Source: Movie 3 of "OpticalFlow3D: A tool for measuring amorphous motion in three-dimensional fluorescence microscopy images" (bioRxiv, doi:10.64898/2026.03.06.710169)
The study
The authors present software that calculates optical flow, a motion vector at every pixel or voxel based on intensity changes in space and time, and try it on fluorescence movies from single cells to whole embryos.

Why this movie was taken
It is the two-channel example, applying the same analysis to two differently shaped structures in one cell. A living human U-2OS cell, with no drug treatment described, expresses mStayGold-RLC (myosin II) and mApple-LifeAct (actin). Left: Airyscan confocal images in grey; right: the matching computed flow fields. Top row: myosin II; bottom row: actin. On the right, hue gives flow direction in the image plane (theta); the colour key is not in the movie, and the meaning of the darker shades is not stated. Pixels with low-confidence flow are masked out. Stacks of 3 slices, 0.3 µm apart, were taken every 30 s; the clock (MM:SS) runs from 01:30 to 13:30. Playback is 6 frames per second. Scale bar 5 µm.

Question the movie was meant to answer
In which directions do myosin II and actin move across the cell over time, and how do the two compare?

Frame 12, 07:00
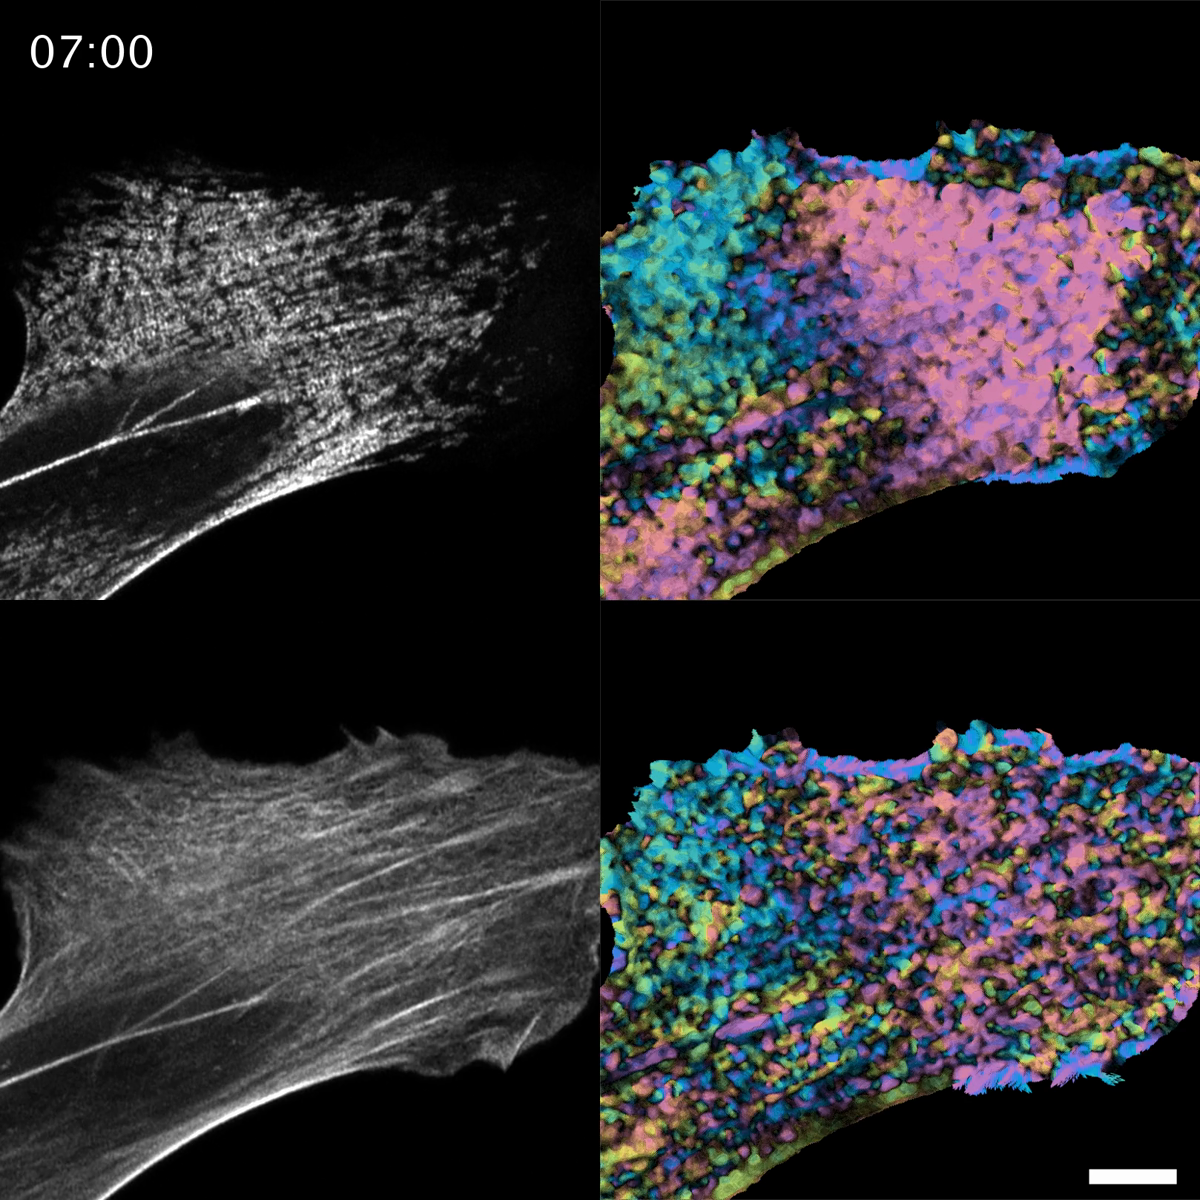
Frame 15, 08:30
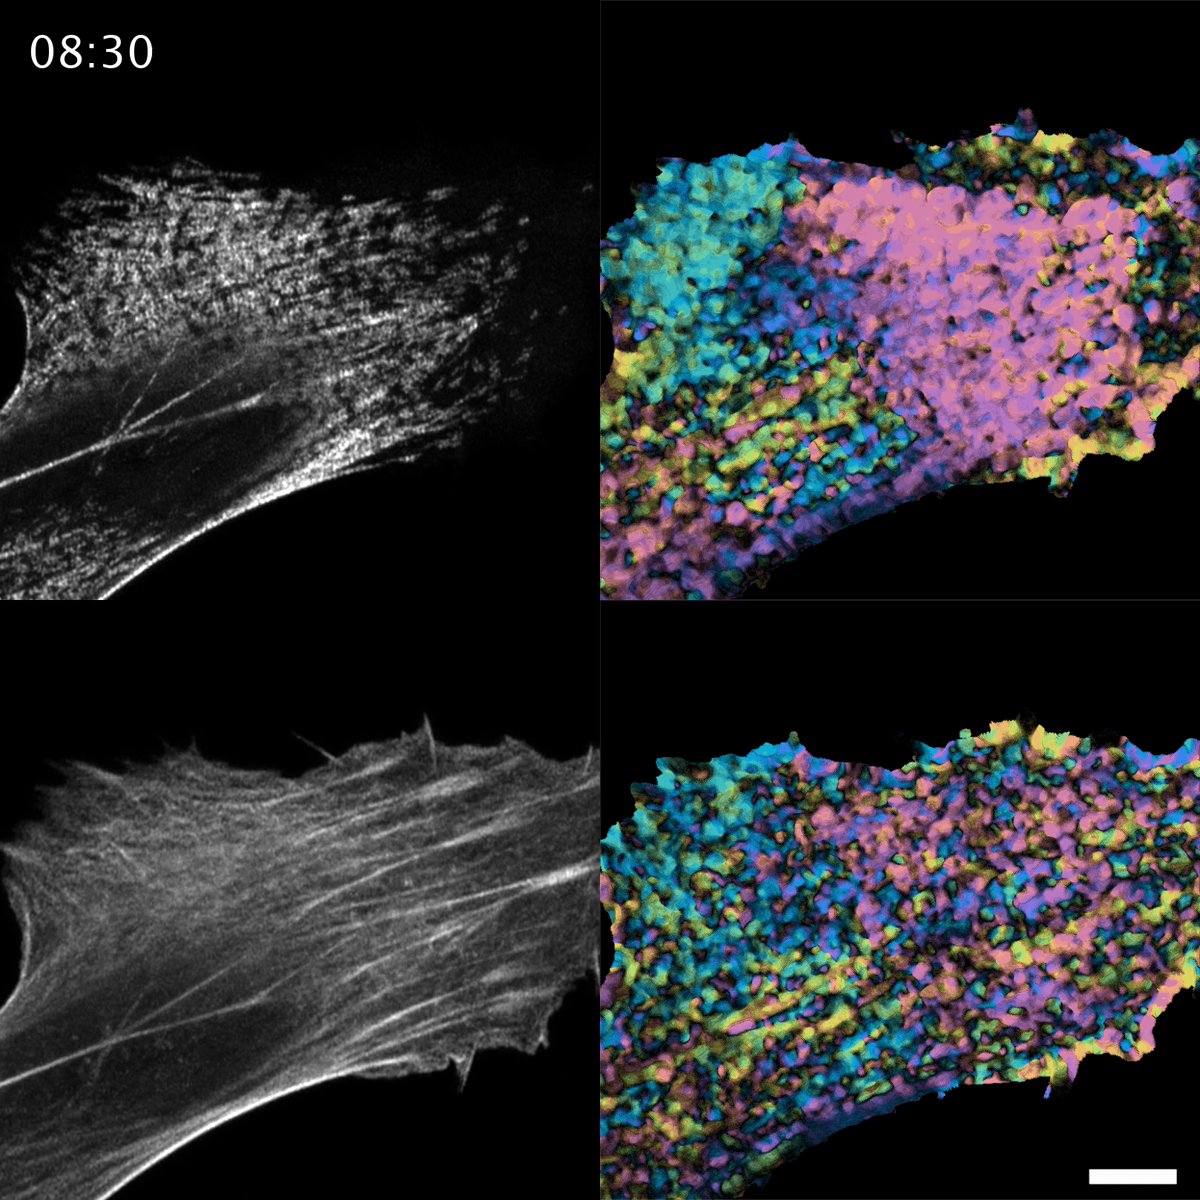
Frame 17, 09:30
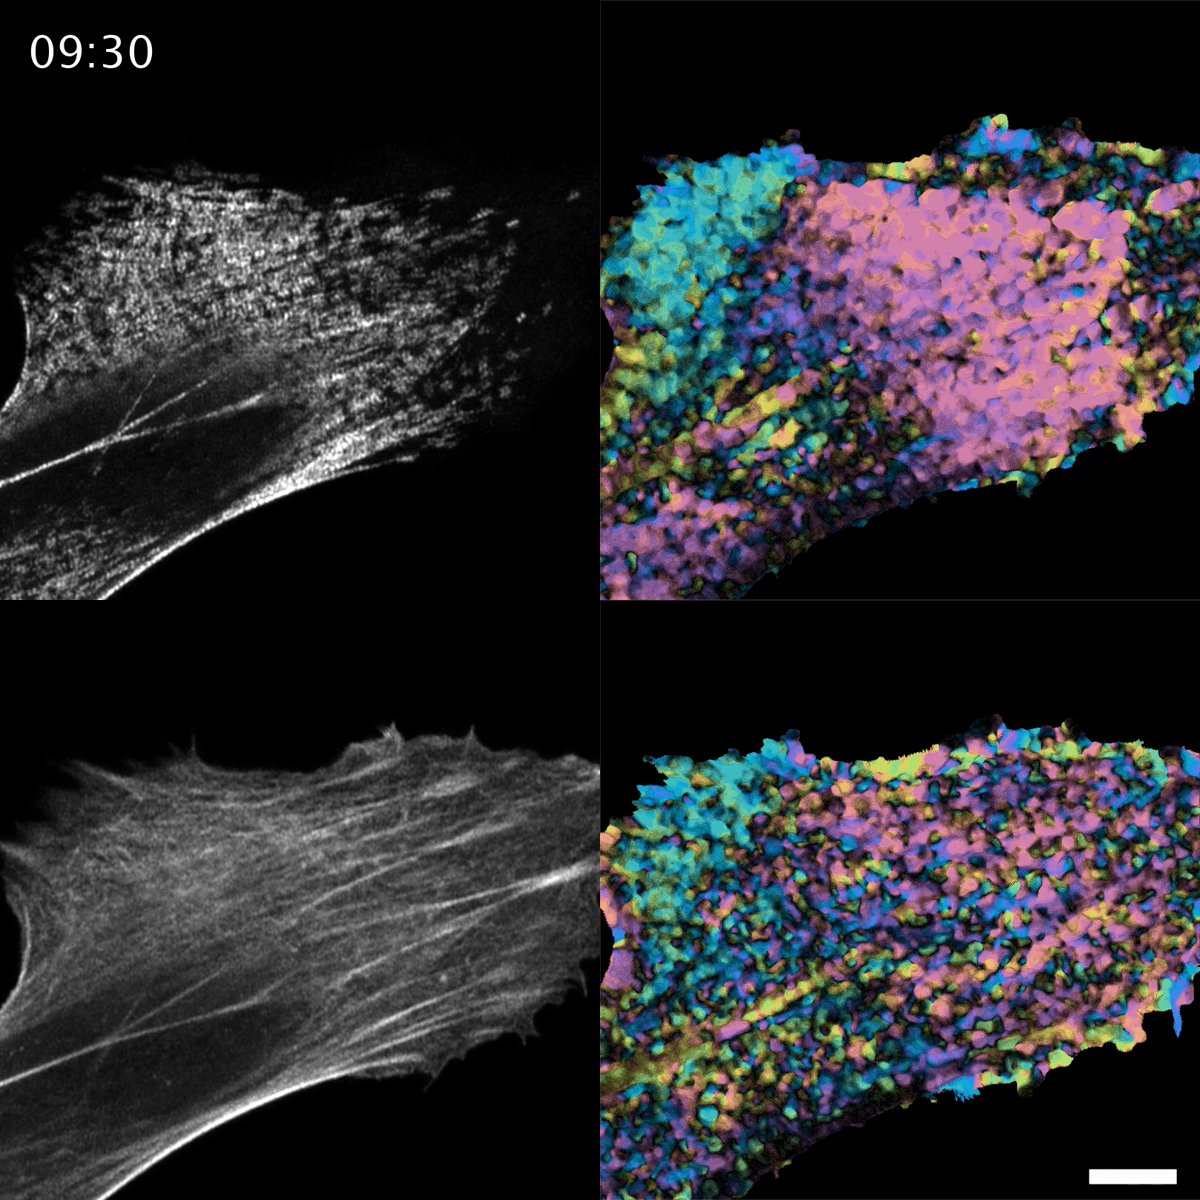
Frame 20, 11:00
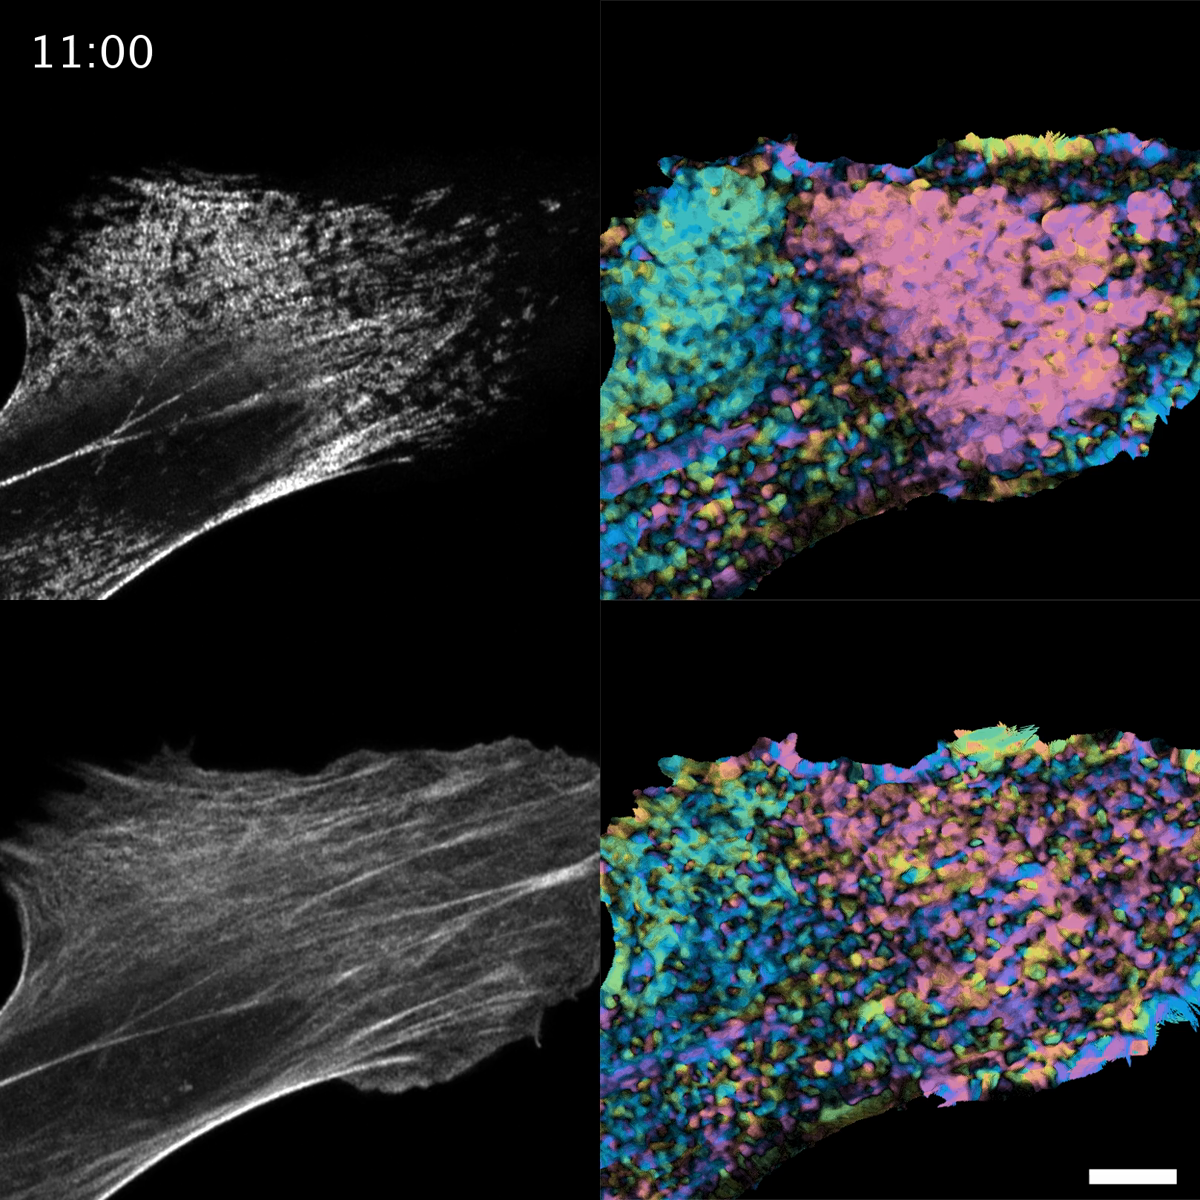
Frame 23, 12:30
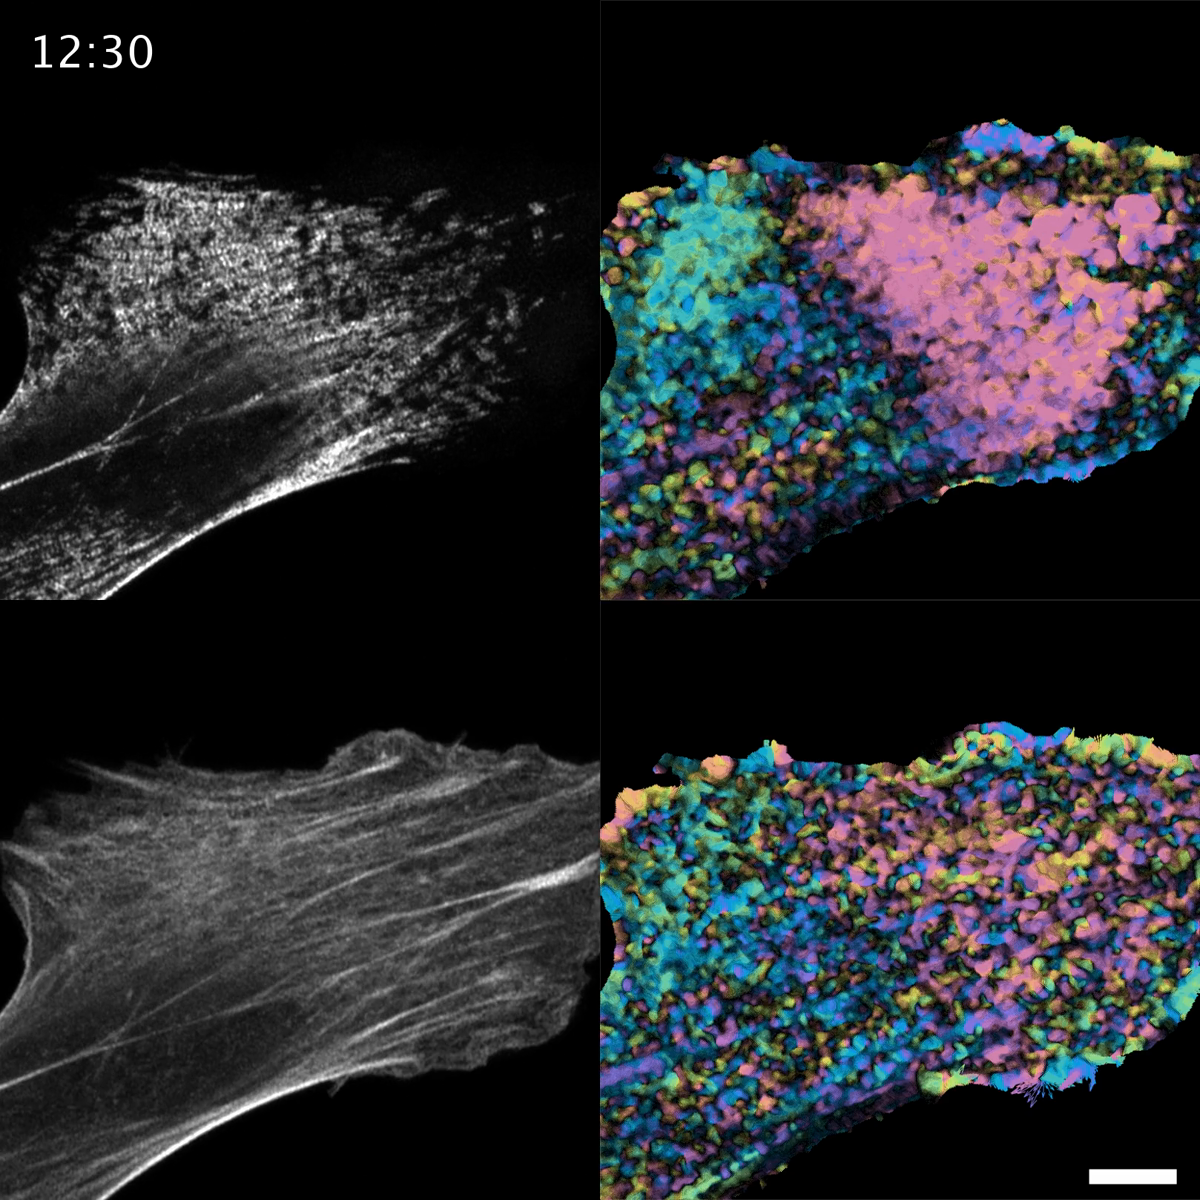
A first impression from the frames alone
Opposite actin-rich margins appear to alternate, one extending while the other retracts, with a repeat of roughly 3-4 min. Seen: at 07:00 and again near 10:00-10:30 the lower right margin extends while much of the upper margin withdraws. Near 08:00-09:00 and 11:30-12:00 this reverses, and by about 12:30-13:00 it swings back. Each time, large parts of both edges share one flow hue, so they move in the same absolute direction. Before about 06:30 the coupling is weaker: the lower edge flips while the upper edge often keeps one direction. The interior myosin II domain on this side does not swing, which argues against stage drift. Established: edges cycle locally between protrusion and retraction, and protrusions can compete through membrane tension, limited Rac/Arp2/3 or actomyosin polarity. Inference: the two margins, more than 10 µm apart, may have become coupled as rivals, making the end wobble from side to side. Only about two to three cycles are seen, so chance is a real alternative. The notes describe each swap but not the recurring alternation.

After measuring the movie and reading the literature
Do opposite cell edges take turns? Unproven
In one human cell, two opposite edges sometimes advance and withdraw in turn, but direct measurement moved them in opposite senses in only 8-9 of 14 later time steps, about what independent edges give, and the apparent 3-minute rhythm matches the time scale that the software's smoothing probably favours.

In one U-2OS cell, ruffling actin margins lie above and below a broad lamella, about 18 µm apart. The first reader saw them take turns after about 7 min. Do the swaps exist, and do they recur more often than two unrelated edges would allow?

The decisive count goes against recurrence. Segmented edges moved in opposite outward senses in 10-11 of 24 steps overall and 8-9 of 14 late steps, both chance levels. Whole-movie velocity correlation is -0.16, p about 0.22.

Some of what was seen is real. Of five proposed episodes, two are clear swaps: at 6.5-7.5 min the upper margin withdrew 0.54 µm while the lower advanced 0.65, and at 11.5-12.5 min the reverse occurred on a smaller scale. Two are lopsided and one weak. The actin flow map gives both margins the same vertical direction in 12 of 14 late frames, r about 0.70, but the relation is reversed early, -0.60, and late p is 0.08.

Evidence the other way should be stated. Late edge correlation reaches -0.50 (p 0.04) for some window starts, then falls to -0.3 one step later. One sub-segment pair of five gives -0.62, p 0.01-0.02 uncorrected. A post hoc 3-min delay of upper behind lower is significant in smoothed data and not in unsmoothed. Power in the late window is only 56% for a coupling of 0.7. Late-onset coupling is therefore unproven, not disproved.

The 3-4 min repeat is also insecure. The paper smooths time with sigma of one 30 s frame; a matching derivative filter, which I infer rather than read from code, favours 3.1 min, and filtered white noise acquires that median period. Raw edges have no significant period. Drift is unlikely: interior motion is steady and one-directional, and a stable fibre edge does not swing.

The best reading is two ordinary protrusion-retraction cycles drifting in and out of step. Rivalry through tension or Rac is untested, since the movie has no readout or perturbation. Another cell, Movie 4, shows no alternation (0 of 1).

The source paper does not report it; its only figure of this cell is a single time point. Repeated local cycles are known (PMC3914813), and seesaw oscillation is demonstrated between arms of branched cells (PMC12757058). What remains new is a hint in one cell. Many cells filmed every 5 s with unsmoothed edge kymographs would decide.

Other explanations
1. Real competition between margins starting after about 6-7 min, by tension, limited Rac or contractility (about 13%). For: 2 clear swaps of 5; late r -0.42 to -0.50 for three of five window starts; late flow-colour r 0.70. Against: 8-9 of 14 steps is chance; late r drops to -0.3 with a one-step shift; smoothed edges are null; 0 of 1 other cell. Mechanism untested.

2. Upper margin following the lower by about 3 min (about 7%). For: r 0.75-0.81, p 0.004-0.03 after choosing the largest of 13 lags, smoothed data. Against: unsmoothed p = 0.33; post hoc and about one filter period.

3. Sample drift (under 2%). Whole interior shifts by at most 0.55 px in y; the right interior shifts 0.3-1.05 px in y and 0.7-3.4 px in x per frame, steadily in one direction, consistent with the known inward actin flow. Neither swings. The stable lower-left fibre edge has velocity SD 0.12 px/frame against 1.4 and 2.1 for margins and does not co-vary with the upper one (r -0.03).

4. Ruffles lifting out of the three-slice stack and passing for retraction: not testable.

5. Repeated or spliced frames: not seen; frame differences 6.8-9.7.

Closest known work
Nearest: PMC3914813 (passages read). Lamellipodia protrude and retract repeatedly; edge cycles of 1-2 min and whole-lamellipodium cycles of about 10 min are reviewed. Same: recurring local cycles. Differs: no opposed-margin alternation in the passages read. What is left as new: only an unproven hint of alternation in one cell.

PMC12757058 (passages read): seesaw oscillations between competing arms of branched cells on networks, in model and HUVECs. Same: rival protrusions alternating. Differs: separate arms at junctions; here two sides of one end, not demonstrated.

PMC13279283 (passages read): local Rac activation raises Rho at the opposite side through membrane tension. Differs: optogenetic front-back signalling.

PMC10150694 (passages read): competing neutrophil fronts coordinate through stretching. Differs: a single decision in channels.

Abstract openings only: PMC4900667, PMC8942371 and PMC7380942, PMC4758609.

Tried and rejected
Four segmentations gave much the same result. The scale in a check was wrong (bar detection caught other pixels) and was corrected; correlations are unaffected. Raw early r is sensitive too: +0.41 to +0.44 over ten steps but -0.06 over eleven. Also tried: sub-segments, sliding windows, lags, segment matrix, myosin-channel colours, permutation and phase nulls, injected coupling as positive control. Flow-hue index checked against edge motion: r 0.72 upper, 0.92 lower by column fraction, but 0.59 and 0.81 by mean velocity, so colour exaggerates small motions, especially above. Movie 2 was opened but not measured.

